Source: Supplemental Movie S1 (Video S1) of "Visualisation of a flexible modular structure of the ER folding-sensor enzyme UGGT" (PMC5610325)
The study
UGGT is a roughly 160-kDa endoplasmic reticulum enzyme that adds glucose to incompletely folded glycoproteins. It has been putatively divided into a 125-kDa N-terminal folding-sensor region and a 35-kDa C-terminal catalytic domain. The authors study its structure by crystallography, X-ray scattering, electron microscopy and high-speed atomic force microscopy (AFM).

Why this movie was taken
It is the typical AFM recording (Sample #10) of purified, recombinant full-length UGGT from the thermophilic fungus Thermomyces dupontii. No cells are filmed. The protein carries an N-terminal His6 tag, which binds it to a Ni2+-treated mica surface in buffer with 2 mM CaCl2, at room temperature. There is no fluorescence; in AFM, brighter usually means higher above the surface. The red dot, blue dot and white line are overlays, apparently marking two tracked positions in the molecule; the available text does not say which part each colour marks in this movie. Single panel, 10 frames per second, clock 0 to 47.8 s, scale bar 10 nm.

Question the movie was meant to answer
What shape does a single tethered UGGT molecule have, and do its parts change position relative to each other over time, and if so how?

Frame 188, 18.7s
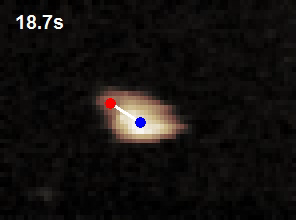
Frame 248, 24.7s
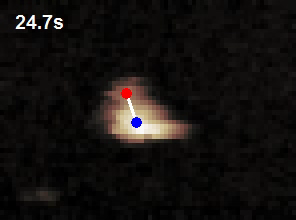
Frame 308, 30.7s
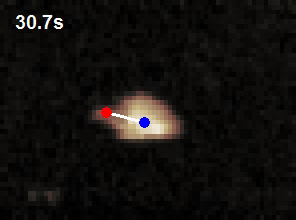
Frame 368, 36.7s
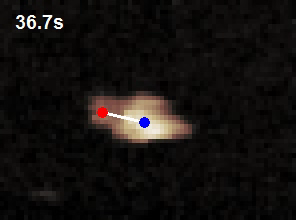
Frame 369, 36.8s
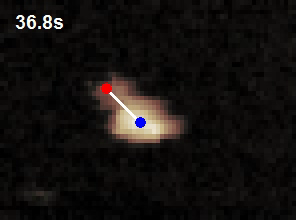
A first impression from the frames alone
The lobe switches between long calm spells and restless spells, and leaves the first calm in one frame. Seen: after frequent hops up to about 11 s, the inter-dot line stays within about 8-43° from about 13 to 24.6 s. It jumps from 32° to 71° in one frame at 24.7 s, swings widely until about 39.5 s, then stays near 26-36° for almost 8 s. Inference: a simple freely jointed lobe with one friction would not give ten-second quiet periods and 0.1 s hops in one molecule. A slow hidden variable probably gates the mobility: lobe-body contact, a locked joint state, mica sticking or changing tip force. In an enzyme, this could be a slow exchange between a locked and an unlocked sensor-catalytic interface. One molecule and two calm spells cannot separate these causes.

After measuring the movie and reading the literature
Enzyme's small lobe alternates restless and quiet spells
In this film of one surface-bound enzyme molecule, the small lobe alternates between seconds of wide swinging and seconds of near stillness; the paper already plots that trace, and nothing in the film tells a lock inside the enzyme from the lobe sticking to the mica or the scanning tip acting on it.

What could not be tested comes first. No force log, second surface, ligand or solution measurement is available, so the cause is open, and the one comparable movie did not clearly repeat the effect: S2 gave p = 0.36 and, in three variants, 0.32, 0.12 and 0.04. S3 is deformed and cannot test it.

UGGT checks glycoprotein folding with a large sensor body and adds glucose with a smaller catalytic lobe. Here the body is tied to mica and the lobe swings beside it. In this one molecule the swinging comes in spells, two restless and two quiet. The angle SD is 14° in the first 11 s, 7° from 13 to 24.6 s, 16° from 28.6 to 39.6 s and 4° to the end; unmarked pixels agree and the body does not share the pattern. Surrogates do not reproduce such uneven windows (p = 0.001). The result survives without the last calm, in every 295-frame cut, and in the pixel angle.

The lobe does not leave its first calm for good at 24.7 s. It makes two one-frame excursions and stays quiet about four seconds more; the fitted change is near 29.8 s. Hops within 0.1 s say little, because successive frames are only weakly correlated. What changes is how widely the lobe ranges, not demonstrably how fast it moves. The last calm is near the one-pixel limit.

The two calms differ in angle, inter-dot length and lobe brightness, which argues against one locked joint. I infer changing contact with mica as likeliest, at about 45%. Imaging change is a serious rival: background noise is higher in the second restless spell (p = 0.001) and the tail differs between spells, though the first restless spell shows no significant noise rise and the opposite tail direction. Docking on the body is not excluded; structural work on a relative reports a tight interface and disputes the flexible tether.

The paper plots this exact trace in Fig. S11. By eye, 4 of its 10 molecules, this one included, show clear spells, two show shorter ones and four do not. The text says only that positions are variable but not random. The observation is thus in print as a curve; I did not find switching mobility described in the passages read or in the literature searches. The next step is to test the ten original traces against force records, on another surface and with ligand.

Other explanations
1. Tip force or imaging state drives it. About 25%, not excluded. For: in 1-s blocks, background noise is higher in the second restless spell than in either calm (4.85 against 4.61 and 4.57; p = 0.001 and 0.0005), and tail signal differs in all three restless-calm comparisons (p = 0.02, 0.004, 0.01); debris height p = 0.007, best of nine tests. Against: the first restless spell has no significant noise rise (p = 0.13) and its tail is higher, not lower, than in the first calm (52 against 49); whole-trace noise correlations fail circular shifts (p = 0.21-0.36) and body height is unrelated (r = 0.01). Only typical amplitudes are reported.

2. Reversible docking of the catalytic lobe on the sensor body. About 18%. For: Chaetomium UGGT has a 1,400 Å2 interface, with 44 of 48 residues conserved in this enzyme. Against: the calms differ in pose, and in the last one the lobe is extended rather than merged into the body.

3. Tracking or quantisation artefact. About 5%. Against: swings are plain in raw frames and the pixel angle passes the same test. Quantisation limits the calm floor only.

4. One stationary process. About 5%. Against: surrogates fail. These surrogates are linear, so nonlinear stationary models with slow memory are not excluded; slow memory would itself be the hidden variable.

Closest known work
Nearest: PMC5610325 (source, opened). Same molecule and same trace, plotted in Fig. S11. Left as new: only the statistical reading that the range of motion switches, in one molecule.

PMC8024514 (opened, selected passages): disputes this paper's model. It argues from crystal structures, simulations and conserved contacts that the catalytic domain is rigidly held by the beta domains, and that AFM pulling likely denatures the interface. Bears on the lock idea; no time trace of this kind in the passages read.

PMC9776203 (opened): review of high-speed AFM of disordered and dumbbell proteins. Tip effects reported small, mica friction real, disordered-chain motion uncorrelated between frames. Different proteins; no quiet/restless switching in the parts read. Its small tip effect counts against rival 1.

PMC9352907 (opened, selected passages): PDI in solution by FRET, including submillisecond exchange; says fixing to mica may alter dynamics and that it disagreed with AFM. Different enzyme.

PMC7687155 (opened): calnexin-cycle review; only reference-list hits.

PMC7496922 (abstract only): the scanning tip can disrupt binding; supports rival 1.

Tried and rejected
- A sustained restless phase from 24.7 s: rejected, two isolated frames.
- Overlay or pixel-grid artefact: rejected for the swings.
- One stationary linear process: rejected.
- Imaging change: my first test (circular shift) found no consistent link; the block test found higher noise in the second restless spell and tail differences. Not rejected.
- Repeat in S2: p = 0.36, 0.32 and 0.12; 0.04 only after detrending. Not confirmed.
- Two-state fit: likelihood beat 20 of 20 shuffles, but dwell times depend on the signal used.
- Not possible: force logs, another surface, ligand, solution FRET. Not done: digitising Fig. S11; the other samples were judged by eye.

